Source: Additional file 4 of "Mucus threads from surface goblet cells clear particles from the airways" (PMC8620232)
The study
The authors open pieces of airway from newborn wild-type and cystic fibrosis (CFTR-null) piglets and from weaned pigs, keep them alive, and film mucus made by submucosal glands and by surface goblet cells. They ask where different mucus structures come from and how they move.

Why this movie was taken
It is a low-magnification view of a wild-type piglet trachea explant after adding negatively charged, carboxylate-modified fluorescent beads (0.04 µm, red-emitting, shown here in greyscale; bright means bead signal). In this set-up the tissue is kept at 37 °C, covered by only a little buffer, and tilted 20 degrees with the head end uppermost, so transport toward the head works against gravity. Single panel, stereo microscope time-lapse, 5 min of real time played at 16× speed. No clock or scale bar is visible in the frames supplied. The legend of the matching figure says the field includes a mucus bundle coming out of a gland opening; nothing is marked in the supplied frames.

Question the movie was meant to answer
How are the beads distributed on the airway surface, and what moves, where and how, over five minutes?

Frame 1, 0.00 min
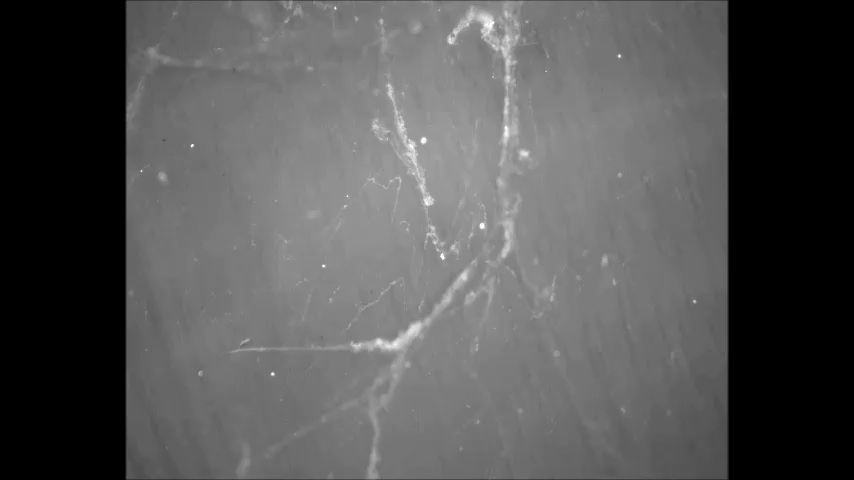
The inner surface of the piglet trachea is a sheet of ciliated cells with goblet cells among them, and submucosal glands open onto it through narrow ducts. In piglets, glands release MUC5B as linear bundles, flushed out by gland liquid whose secretion depends partly on CFTR; surface goblet cells make mainly MUC5AC, which coats and may tether those bundles [PMC5596833]. Beating cilia normally carry this material toward the larynx. The 40 nm beads, too small to resolve singly, report only mucus that captures them. In earlier piglet work such beads did not colocalise with gland bundles, and what they bind is unclear [PMC5596833], so here they may outline surface-cell mucus, including any coat on a bundle.

At the start, bead-binding mucus forms a sparse network of thick, branching strands and fine, kinked threads. The epithelium between them carries little distinct signal, although mucus that does not bind beads would not show. Isolated bright spots are probably bead clumps or small mucus flecks. One thick strand narrows to a long, straight thread with a pointed end, as if pulled taut from an anchor. That end is a candidate gland opening, but no duct is visible. Blurred branches probably lie at another height. A single frame cannot yet show ciliary transport, its direction, or each strand's cellular source.

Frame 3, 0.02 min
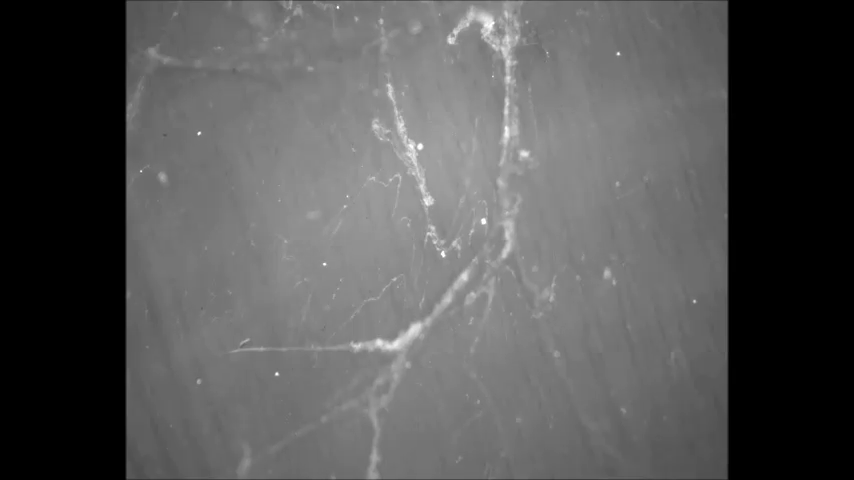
Within about a second, small unattached particles are already travelling while the large mucus strands hold their place. Several compact bead clumps or mucus flecks shift steadily from frame to frame, but not all the same way: one far from the main bundle heads up and to the right, while the bright clump beside the finely textured strand drifts the opposite way, and a few blurred particles move down. Others barely move.

Beating cilia probably drive some of this drift through the thin liquid. The mixed headings suggest local swirls or layers at different heights, perhaps with blurred particles floating above the cilia and carried by return flow or gravity. The head end is unmarked, so none of these paths can yet be called transport toward the larynx.

The thick branching bundle and the pointed end of its straight thread stay put, consistent with tethering, though one second cannot exclude slow movement. The kinked threads beside the bundle shift only slightly.

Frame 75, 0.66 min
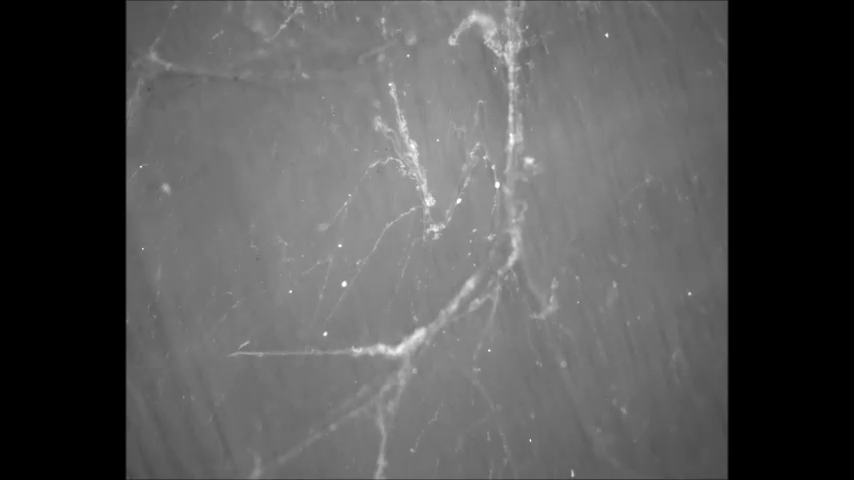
The fine mucus threads are now being drawn out between holdfasts, while the thick bundle settles slowly the other way. Left of the bundle, a kinked thread rises and straightens until its upper end meets, at least in projection, the tip of the finely textured strand. On the strand's other side, loose threads rise into a clear arch. Two bead clumps on this side climb quickly at first, then slow almost to a stop, as expected of cargo on a thread whose slack is running out. Ciliary drag against an elastic tether probably explains this better than failing cilia, because nearby free specks keep moving.

Sharp, small specks on both sides of the bundle mostly travel upward, so this is probably the ciliary direction. The bundle's stem and adjoining soft clump instead creep down and right by about 1% of the field's width relative to the epithelium, and blurred mucus elsewhere creeps down too. This overlying layer is probably sinking as liquid thins, which an oblique view shows partly as a shift, or sliding down the tilt. The large bright clump crosses the textured strand without sticking and continues down-left, probably in overlying liquid. The straight thread's pointed end holds, strengthening the case for an anchor.

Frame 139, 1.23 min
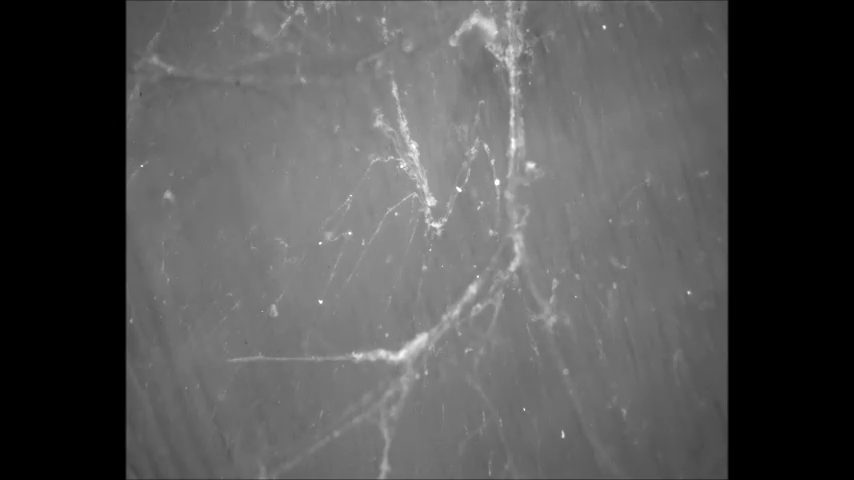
The fine mucus is acting as a net that catches, delays and sometimes releases passing material, while the thick bundle keeps settling slowly against the traffic, now nearly 1.5% of the field's width from its starting place relative to the epithelium. That steady creep, shared with other blurred mucus, fits a sinking or sliding layer rather than ciliary transport. West of the textured strand, one bead clump hangs almost still for about 20 s. A loose, coiled thread carrying a second clump then comes up beside it, and both move on together a short way in the probable ciliary direction, apparently joined. Capture probably adds ciliary drag until a weak hold gives way. Another clump climbs only slowly near a thread's trailing end, consistent with an elastic tether.

A short piece leaves the pointed end of the straight thread and seems to become the fleck that rises and then slows. The tip settles slightly the opposite way at about the same time, so it may be held, but not rigidly, and no duct is visible.

The large clump crosses this thread without sticking, then curves down and out of view, supporting flow in a layer above the cilia.

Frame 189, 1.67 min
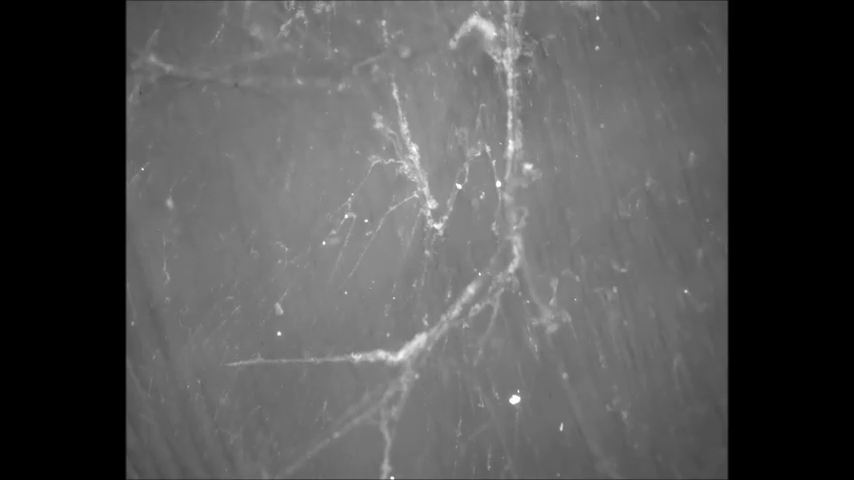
Mucus cargo is moving both ways at once, and which way probably depends on whether it touches the cilia rather than on its size. A large bead-rich clump enters from below, rises in the probable ciliary direction among fine vertical threads, then slows to less than half its fastest speed. Those threads may be braking it, though weaker local ciliary drive is possible. It appears about three times larger in area than the bright clump that left earlier, so it is probably different material.

Opposite traffic continues: a small bright clump passes from the textured strand down-left across the tethered thread without sticking. The clump near the trailing thread's end pauses, then turns down-left and accelerates. It has probably come free into the overlying flow, so any tether there was weak.

The lower of the paired clumps has stalled while the upper swings upward, as if pivoting about a hold. In the last second, the epithelium, textured strand, arch and the straight thread's tip all jump down together, while the thick bundle lags and swings left relative to them. A knock to the explant probably caused this, so the tip's step is not a slipping anchor.

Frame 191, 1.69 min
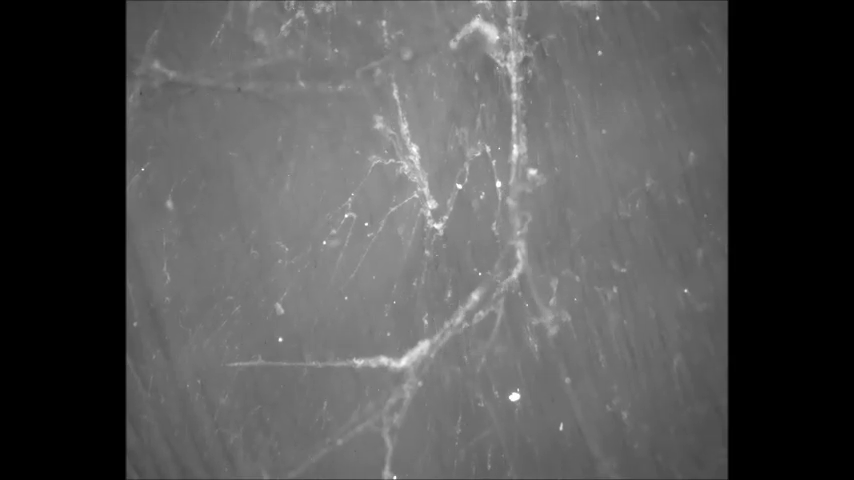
The thick mucus bundle now swings back after the jolt to the explant, moving as a connected unit in about a second. Its long stem, side branches and adjoining soft clump, with other blurred mucus far from it, all shift right and down, while the textured strand, the arch and its cargo, which moved a second earlier, now stay in place. The bundle had lagged left when the tissue jumped; this rebound returns it almost exactly to its former place relative to the textured strand. The lurch is therefore probably a recoil within disturbed, sloshing liquid, not ciliary transport, new secretion or a broken tether.

The response still reveals mechanics. Displacement falls steadily along the straight thread, from large where it joins the bundle to almost nothing at its pointed end, as if pivoting there, which strengthens the case for an anchor. The bundle and the blurred mucus seem loosely suspended above the fine mucus near the cilia, which moves with the tissue.

The large clump still rises, so transport near the epithelium appears to continue.

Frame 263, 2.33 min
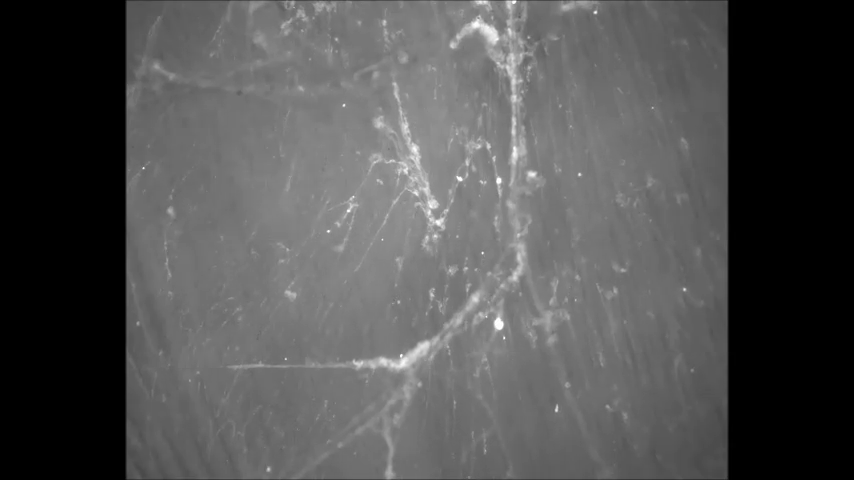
Bead-laden mucus now follows a path that looks partly circular. After the jolt the bundle relaxes within seconds, bobs once more in a weaker disturbance at about 2.15 min, and otherwise resumes its slow settling, so its tethers show no lasting slip. Fine threads and flecks emerge on the bundle's upstream-facing border and keep rising, so it probably bridges over the ciliated surface and lets this fine material pass beneath.

Some of this fine mucus gathers as a tuft at the textured strand's lower tip, suggesting that ciliary transport feeds held strands with new material. A looped thread rises, then slows with its legs trailing, as if tethered.

The large clump slows, then speeds up, lengthens and reaches the bundle's side branch; capture is not yet shown. One freed clump sinks past the straight thread, then curves slightly back toward the bundle as it leaves below. The small clump that had been drifting down-left crosses the left-hand threads, turns upward, accelerates, then slows and begins to curve over at the top of its climb. It has probably passed from return flow into cilia-driven flow without sticking to either.

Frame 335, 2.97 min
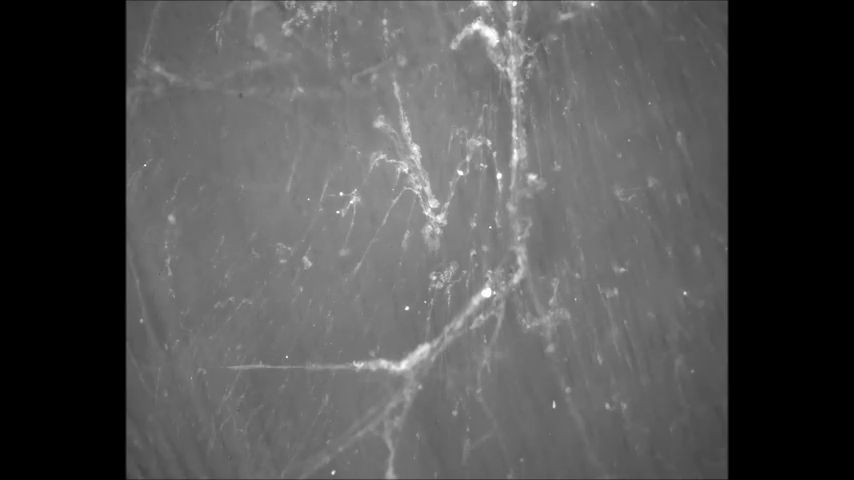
The thick mucus bundle now appears to hold large cargo while smaller material keeps passing. The large bead clump rises to its side branch, veers left along it, and slows from a steady climb to almost a standstill over the main strand. Adhesion, or snagging on the branch, probably balances ciliary drag, although contact at one height is unproven. Passage beneath the bundle is therefore selective rather than free: a smaller clump emerges beyond its lower bend and keeps climbing, though more slowly.

Downstream, loose threads fold into a tangled net with trailing legs. Its lower part catches up while its upper part hardly advances, as expected if cilia push mucus against a weak hold.

The small clump that had turned upward near the left-hand threads now completes a loop: it curves over, descends beside the textured strand and comes back down onto those threads, close to where it first turned. One speck swings left across them, while nearby mucus still climbs. A single clump moving both ways over the same patch shows real recirculation, probably between cilia-driven flow and a return layer above it. The straight thread's pointed end stays put, so continued anchoring remains plausible.

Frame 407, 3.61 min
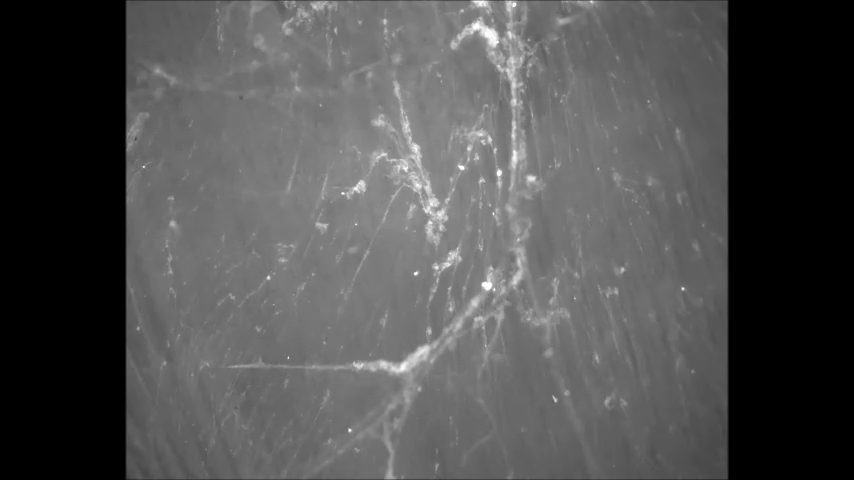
The cilia are now combing loose mucus into compact tufts and trailing threads, and the bundle's hold on the large clump is yielding slowly. That clump becomes lobed and creeps only slightly in the probable ciliary direction, while the bundle and the straight thread's pointed end barely shift. It is therefore sliding or stretching its attachment rather than being firmly bound. The smaller clump nearby climbs several times farther, with only a brief slowing.

The tangled net hardly advances for about 25 s, then tilts, narrows and moves on while its legs lengthen. Drag on its head probably exceeds a weak hold on its tail. Beside it, mucus downstream of the bundle strings out into aligned threads.

The speck I described as descending onto the left-hand threads did not stay: it continues steadily down-left. Another speck moves quickly up-left past the slower clump. Both probably travel in liquid above the mucus, where flow directions differ locally.

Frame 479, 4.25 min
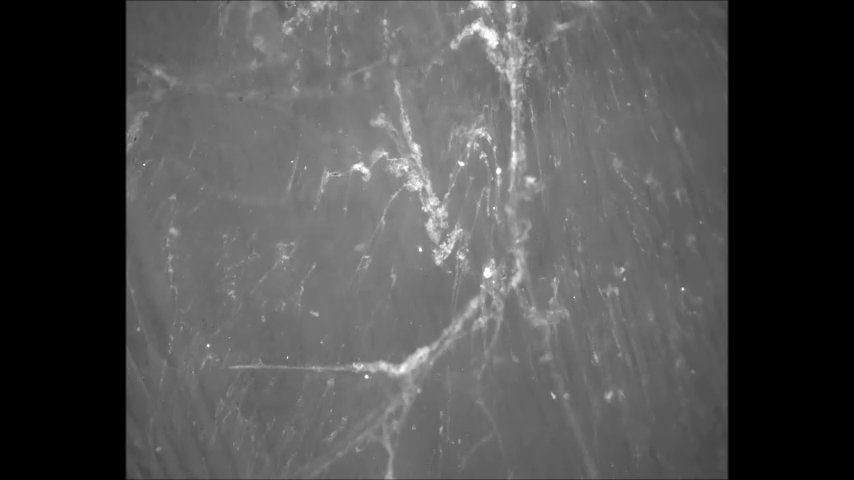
The held strands are growing by gathering mucus that the cilia deliver from below. Beneath the textured strand's tip, the trailing tuft's head advances little while its long tail is swept up behind it, so the tuft shortens into a granular mass that now appears to extend the strand. This corrects my last note: the head, not the tail, was probably the restrained part. Left of the strand, a fleck climbs to a nearly stationary clump, slows and seems linked to it by thin threads, leaving a leg trailing below.

The smaller clump rises, then nearly stalls beside the tuft, probably tethered. The large clump keeps creeping off the bundle's branch at a fairly steady pace, trailing fine threads, as expected if its attachment yields slowly. The bundle and straight thread hold their place.

One speck drifts left, then turns in the probable ciliary direction and accelerates, while another descends toward the thread's pointed end. Local circulation probably still re-delivers loose material to the cilia.

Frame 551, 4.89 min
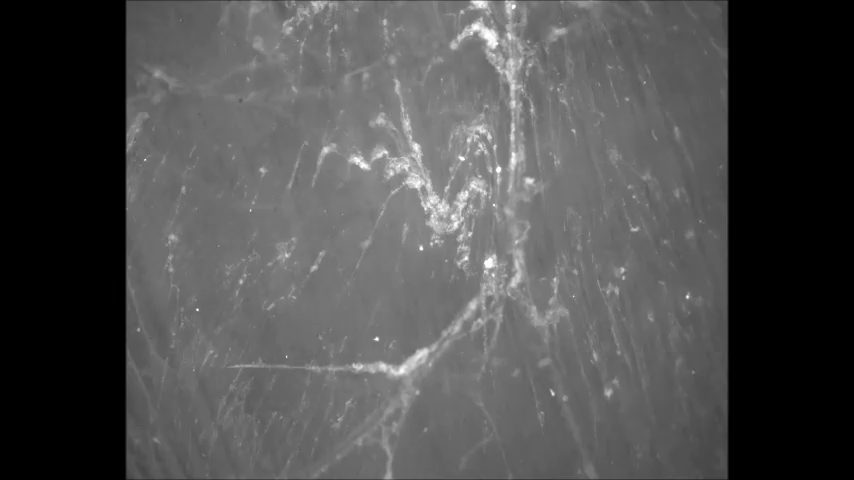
The cilia are now folding the held strand's free end upward and packing newly delivered mucus onto it. The tuft below the textured strand swings up into the second limb of a V that reaches the arch's threads, at least in projection, while its lowest point rises and then slows. A neighbouring granular fleck with a long tail climbs beside the tuft, slows and merges with this limb. Its bead-dotted tail is then drawn up from the bundle's side and shortens in little more than ten seconds into a hanging granular tuft, probably because cilia keep pushing its free end after its head is caught. The smaller bright clump, by contrast, does not resume climbing: it stays fixed below the V while specks pass, so it is probably tethered.

On the other side, a looped fleck climbs a tethered thread toward its root, and a free fleck appears to join the chain of clumps.

The large clump keeps creeping at about its earlier pace; the bundle and straight thread hold. The clump that looped and then descended toward the pointed end slows, turns and accelerates in the probable ciliary direction, its second such reversal, supporting recirculation. Travel toward the larynx remains unproven without a marked head end.

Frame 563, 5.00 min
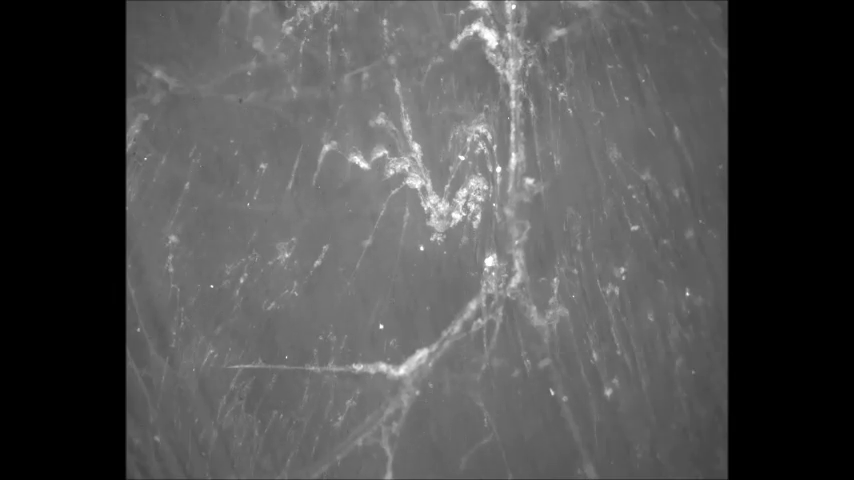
Cilia finish packing the hanging tuft onto the held mucus. Its free lower end folds upward into the V's second limb, quickly at first and then more slowly, as expected if drag compacts mucus against a restrained head. The V's lowest point hardly climbs, so the hold persists.

Delivery from below continues. A knobbed thread rises steadily toward the bundle's side branch, fine filaments show beyond the straight thread, which again seems to bridge over moving mucus, and another thread climbs toward the textured strand's root with a lengthening tail. Free specks keep rising, while the smaller bright clump below the V stays put, probably tethered. The large clump, bundle and pointed end scarcely move.

Over five minutes, beads mark a network of held strands that catch and sometimes release cilia-driven cargo, with return flow probably above. An anchored thread would fit a gland opening, but no duct or MUC5B label shows one, and gland bundles emerge lined up with ciliary flow [PMC10661087], whereas this thread lies across it; the long stem fits that orientation better. Beads did not mark gland bundles in earlier piglet work [PMC5596833], so the signal cannot settle the origin, and headward transport remains untested.

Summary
Beads mark a sparse network of bead-binding mucus on the ciliated tracheal epithelium. Cilia probably push loose mucus one way, while attachments hold thick bundles and strands back. At 0.00 min, thick branching mucus and kinked threads carry most of the distinct signal. By 0.66–1.23 min, fine threads straighten between holdfasts and passing clumps are caught or released. Other clumps drift the opposite way, probably in overlying liquid. Meanwhile the bundle settles slowly against the traffic. At about 1.67–1.69 min the explant jolts; the bundle lags, then swings back, while its straight thread pivots at its pointed end, suggesting an anchor. A large clump reaches the bundle's branch near 2.33 min, slows by 2.97 min and then only creeps. Nearby, smaller mucus keeps passing, apparently beneath the bundle. From 3.61 to 5.00 min, arriving threads fold and pack onto the textured strand, turning it into a bulky V. Drag from beating cilia against elastic, sometimes yielding tethers probably explains this stop-and-go transport.

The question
Partly. Beads are distributed unevenly, concentrating on bundles, strands, threads and compact clumps, with little distinct signal on the epithelium between (0.00 min). After 0.66 min about nine in ten of the tracked moving features travel up the field; the few that descend typically move about one and a half to three times as fast. One clump can be followed descending, rising, looping over, descending and rising again (1.5–5.00 min). The thick bundle is not carried along: it creeps the opposite way by about 3% of the field's width relative to the epithelium over five minutes, half of it before 1.7 min, and its sudden shift at 1.69 min is largely a rebound. Held strands reshape and gain mucus (2.33, 3.61 and 5.00 min). Direction relative to the animal remains unanswered because the head end is unmarked, and speeds cannot be calibrated without a scale bar. The legend supports a gland bundle in this field, but no visible duct or mucin label identifies it, and such beads did not colocalise with gland bundles in earlier piglet work [PMC5596833].

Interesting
1. Held mucus grows by capturing moving mucus, as the V shows by 5.00 min; the bead-bright area around the textured strand rises about 2.5-fold. Continued bead binding contributes, because the bundle's stem also brightens, by about 1.6-fold. I am confident of the gathering, less so of adhesion. Tethering could therefore seed larger aggregates before eventual clearance. Sequential additions of differently coloured beads, with MUC5AC and MUC5B staining, could test it and show whether the sources mix.

2. Aligned threads become much more evident beside and upstream of the bundle between 0.00 and 5.00 min. Goblet cells might be releasing them, but delivery from upstream, gradual bead binding or a changing focal height could explain this equally well. The increase is clear, its cause uncertain. Pre-labelling mucus, then comparing stimulated and unstimulated tissue, could separate these.

3. A single clump reverses twice, so return flow re-delivers material to the cilia. I am confident of the recirculation, but unsure of its depth or whether the thin liquid layer and tilt create it. The bundle's slow creep may share a cause, such as liquid draining or thinning. Depth-resolved imaging with inert tracers, flat versus tilted and with cilia arrested, could test this.

